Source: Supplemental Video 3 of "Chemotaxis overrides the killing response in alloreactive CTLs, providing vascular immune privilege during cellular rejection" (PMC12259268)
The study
The authors ask how the blood vessel lining and the tubular epithelium of a kidney graft fare when the recipient's cytotoxic CD8+ T cells enter it, using patient biopsies, cocultures and live imaging in mice.

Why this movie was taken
It is one of three two-photon intravital movies of transplanted kidneys. C57BL/6 (B6) mice received a kidney from an OVA-expressing B6 donor, then fluorescently labelled effector T cells intravenously. OT-I cells (yellow) recognise an OVA peptide; P14 cells (cyan) recognise a viral peptide and are the nonspecific control. Injected fluorescent dextran (red) marks the vascular compartment. Single panel, a close-up; yellow and cyan arrowheads presumably point to OT-I and P14 cells. The caption gives only the video number; from file order and the arrowed cells lying largely in dextran-free areas, it is probably the extravascular example, but this is not certain. No clock or scale bar is visible in the frames shown; frame interval not stated.

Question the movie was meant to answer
How do OT-I and P14 cells move in this part of the graft, and do the two differ?

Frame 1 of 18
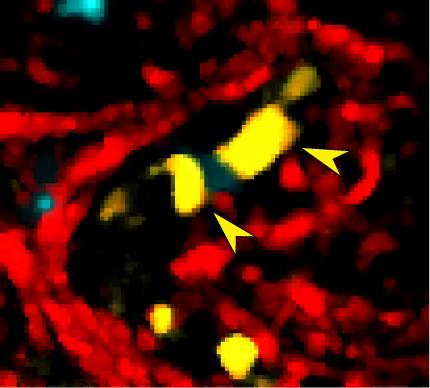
This is a living kidney graft in which dextran fills the plasma of a branching capillary network, probably peritubular capillaries, wrapped around dark spaces that should hold tubules and thin interstitium. Effector CD8+ T cells normally adhere to endothelium through integrins, cross it, and crawl through tissue on actin-driven protrusions. In other tissues, T cell receptor engagement with peptide–MHC class I often makes them slow or stop; OT-I cells, for example, arrest more in OVA-expressing mouse tumours than in tumours without OVA (PMC4114210). The donor cells here express OVA, so OT-I cells can find their antigen on the graft, while P14 cells share the inflamed environment without a matching peptide. Comparing the two separates antigen-driven behaviour from general effector migration.

At this moment several OT-I cells are already in the graft. The two arrowed cells lie in a largely dextran-free strip bordered by capillaries. Both are elongated and both extend processes: the smaller has a short curved stub, and the larger a narrow neck ending in a dimmer knob, shapes that suggest crawling, probing or squeezing through a narrow space. A small dim OT-I-labelled body lies just beyond the stub. Two other OT-I cells look rounder, either less polarised or seen end-on. A dim P14 cell, probably partly out of focus, sits between the arrowed pair, and others lie nearer the edge, one beside a vessel. The arrowed cells are probably extravascular, although a T cell plugging a capillary would also exclude dextran. One frame cannot show whether any cell is arrested.

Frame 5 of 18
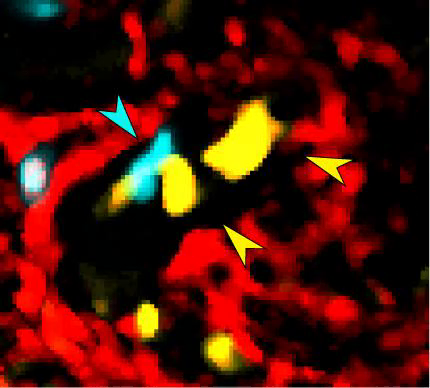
The P14 cell migrates past the arrowed OT-I cells while they hold their positions. It starts between them, passes over or under the nearer one, bends around its end, and finishes stretched along the neighbouring capillary on the far side, a net move of about one cell length relative to that OT-I cell. The OT-I cells shift only as far as the surrounding tissue does, as do the two rounder OT-I cells nearby, so this is a real difference in displacement, although the P14 cell's brightening probably reflects a change in depth. Frame 4 repeats the image of frame 3, so the apparent halt there is not a pause.

The arrowed OT-I cells are not inert. The nearer one's process now runs as a continuous arc to the dimmer OT-I-labelled body, and the larger one's knobbed extension shortens step by step to a small stub, either drawn in or leaving the focal plane. Their elongation now looks more like probing or stretching in place than crawling. TCR engagement with OVA peptide on graft cells, strengthening integrin adhesion, could hold them, but confinement is also possible.

The other P14 cells differ from one another. One overlapping a vessel barely moves after it brightens. Another, cut by the edge of the field, shifts about half a cell length relative to the tissue and then holds, so it may be motile too.

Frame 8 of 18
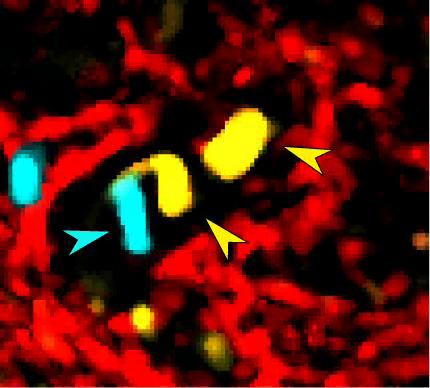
The P14 cell turns and keeps migrating, while both arrowed OT-I cells stay put. It first draws in the end near the bordering capillary and becomes compact, then pushes a new front into the dextran-free space. By now it is elongated again, almost at right angles to its earlier axis and advanced by somewhat less than a cell length. This sequence fits amoeboid crawling, with actin polymerisation building the new leading edge and myosin contraction probably pulling up the rear. Turning across a dextran-free space also favours an extravascular position over passage along a capillary.

The nearer OT-I cell keeps a thin process arching to the P14 cell's rear. The dimmer OT-I body I described may be the tip of this process; it is now hidden by the P14 cell or no longer in focus, so whether the far end has shortened cannot be told. The other OT-I cell's side stub fades, and its outline becomes somewhat smaller, without the cell moving away. A motile neighbour weakens general confinement as an explanation and fits antigen-dependent retention, though TCR signalling is not shown. The rounder OT-I cells also hold their places in the tissue while one of them dims, and the vessel-associated P14 cell still barely moves.

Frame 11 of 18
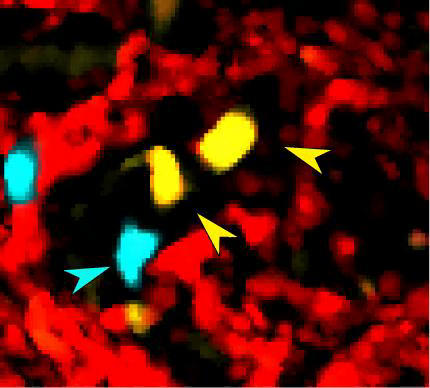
The P14 cell keeps crawling away from the OT-I pair, but slows as it reaches the capillary bordering the far side of the space. Its rear first clears the tip of the OT-I process; then each step shortens, for a total of about half to two-thirds of a cell length. Meanwhile the P14 cell becomes shorter and broader, bulging sideways toward the capillary while keeping a tapered front. It may be probing the vessel wall or a tight passage, or simply pausing, since T cells in other tissues often migrate in stop-and-go fashion. Slowing alone therefore does not indicate antigen recognition.

Both arrowed OT-I cells remain in place apart from small shifts, but the larger one's visible outline shrinks by about a quarter. Rounding up would do this, and so would a shift of part of the cell out of the focal plane. The nearer cell's body keeps its size, and its process stays arched after the P14 cell leaves, so it was not tethered to that cell and may be anchored to graft tissue. The process's fading could mean thinning, but another OT-I cell also dims out of view, so a focus shift is possible. The contrast in displacement persists, although narrower in this interval.

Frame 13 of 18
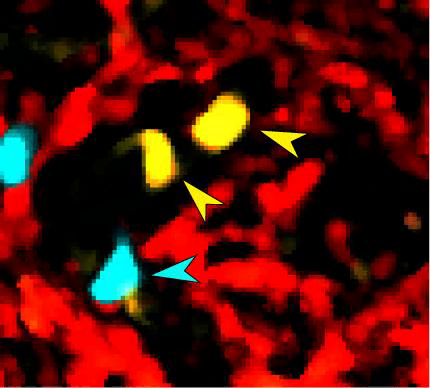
The P14 cell ends its pause and crawls on, which favours stop-and-go migration over arrest at the capillary. It first straightens its narrow front while a side lobe stays beside the vessel, with little net advance. It then moves quickly: the lobe is gone, the front broadens, and a dim tapered tail trails behind, probably a uropod being pulled in by myosin contraction. Relative to the OT-I pair it gains roughly half to two-thirds of a cell length, mostly in this last step. Its front now overlaps a small, dim OT-I-labelled body that has stayed in place beside a vessel, though overlap does not prove contact.

The arrowed OT-I cells keep their spacing and shapes and shift only with the tissue. The near cell's process fades and then reappears along the same arc, so its earlier dimming was probably a focus change rather than thinning. This persistence fits stable attachment, possibly through antigen recognition. The vessel-associated P14 cell also stays put, so lack of movement alone is not antigen-specific.

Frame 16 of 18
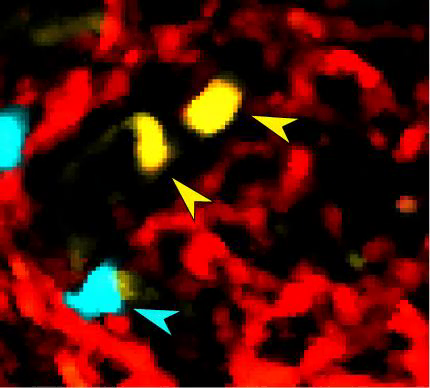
The P14 cell keeps crawling at a fairly even pace, gaining a little over half a cell length on the OT-I pair. Its tapered rear shortens and is drawn in, which supports the uropod reading, and a pointed new front then swings toward the large capillary bordering the space. It could be following the vessel wall or probing a gap; entry into the vessel is not visible.

On the way it overlaps the small OT-I-labelled body and slides past, leaving it beside its rear flank. That body holds its place, so any contact was brief and did not anchor or drag either one.

The arrowed OT-I cells still move only with the tissue. The near cell's arched process can again be followed faintly along the dextran-free space, to about the same reach as in frame 5. The same process coming back into focus is therefore likelier than new growth, and it suggests a long-lived extension while the body stays anchored. This sustained contrast fits antigen-dependent retention, but the vessel-associated P14 cell is also still stationary.

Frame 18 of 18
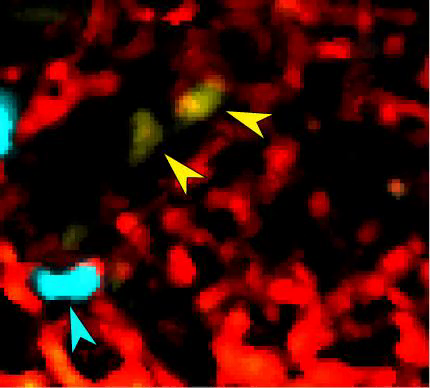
The P14 cell keeps crawling to the end, gaining roughly a third of a cell length on the OT-I pair. Its pointed front first stretches to the capillary bordering the space, then the cell becomes a blunt, slightly curved bar with its front against the vessel, leaving the small OT-I-labelled body behind. This fits a protrusion followed by contraction of the rear. Entry into the capillary is still not shown.

The arrowed OT-I cells keep their positions relative to each other and the tissue. Both dim together and the process disappears as the vessel pattern also changes, so the imaged plane has probably shifted; this is not evidence of retraction or death.

Overall, two OT-I cells stay in place while a P14 neighbour migrates several cell lengths through the same space. That supports antigen-dependent retention, probably through TCR signalling and integrin adhesion, but the stationary vessel-associated P14 cell and the small sample leave it unproven. Killing of graft cells cannot be judged here.

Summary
Effector CD8+ T cells in this kidney graft search tissue between perfused capillaries, where OVA-specific OT-I cells can meet their antigen and P14 controls cannot. In frame 1, two OT-I cells lie in a dextran-free space, with a dim P14 cell between them. By frame 5 the P14 cell has passed the nearer OT-I cell, and by frame 8 it has turned and elongated across the space. It slows and broadens beside a capillary around frame 11, resumes by frame 13, draws in its rear by frame 16, and ends in frame 18 with its front against the large bordering vessel. These shape changes fit actin-driven protrusion with rear contraction. Relative to the OT-I pair its net displacement is about three cell lengths, along a path of about four. The OT-I pair shifts mainly with the tissue. The larger cell loses a knobbed extension by frame 5 and its visible outline shrinks by nearly half by frame 12, through rounding or focus; the nearer cell keeps an arched process. The pair's final dimming probably reflects a focus change. Elapsed time is unknown, and frame 4 repeats frame 3.

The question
The movie answers partly. The tracked P14 cell migrates in a stop-and-go manner and turns through the probably extravascular space, whereas both arrowed OT-I cells stay in place without being inert. Two rounder OT-I cells also hold their places for as long as they can be seen. Frames 1, 8, 11, 16 and 18 show the contrast most clearly. Because the P14 cell shares the space with the arrowed pair, antigen-dependent retention is a reasonable explanation, probably through TCR recognition and stronger adhesion; in OVA-expressing mouse tumours, OT-I cells also arrest more than in tumours without OVA (PMC4114210). The OT-I cells are not immobile everywhere: in another movie of this series (Supplemental Video 1) one OT-I cell travels several cell lengths along the capillary network while another stays put. The movie does not show signalling or which graft cell is contacted. Only one P14 cell can be followed while it migrates, a second, vessel-associated one stays put, and a third at the field edge moves briefly before it is lost, so a general difference would need many tracks. Frame intervals are needed for speeds.

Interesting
1. The nearer OT-I cell keeps a thin arched process while its body stays in place (frames 5, 9, 11, 16), with a similar reach early and late. It could scan or grip a tubule or its basement membrane. The process is clear, but its role is a guess. Membrane and tubule labels, with integrin or MHC class I blockade, could test it.

2. One P14 cell remains beside or inside a vessel without matching antigen (frames 2–18). Inflamed endothelium or capillary plugging could hold it. I am fairly sure it is stationary, but not where it sits. An endothelial label with z-stacks, followed by LFA-1 or VLA-4 blockade, would separate these options.

3. The P14 cell crosses the dextran-free space rather than only following its margin, so T cells may be within a tubule instead of the interstitium, as in tubulitis. Confidence is low, because one optical plane cannot place cells in depth. Labelled tubular epithelium and basement membrane in three-dimensional imaging would settle it.

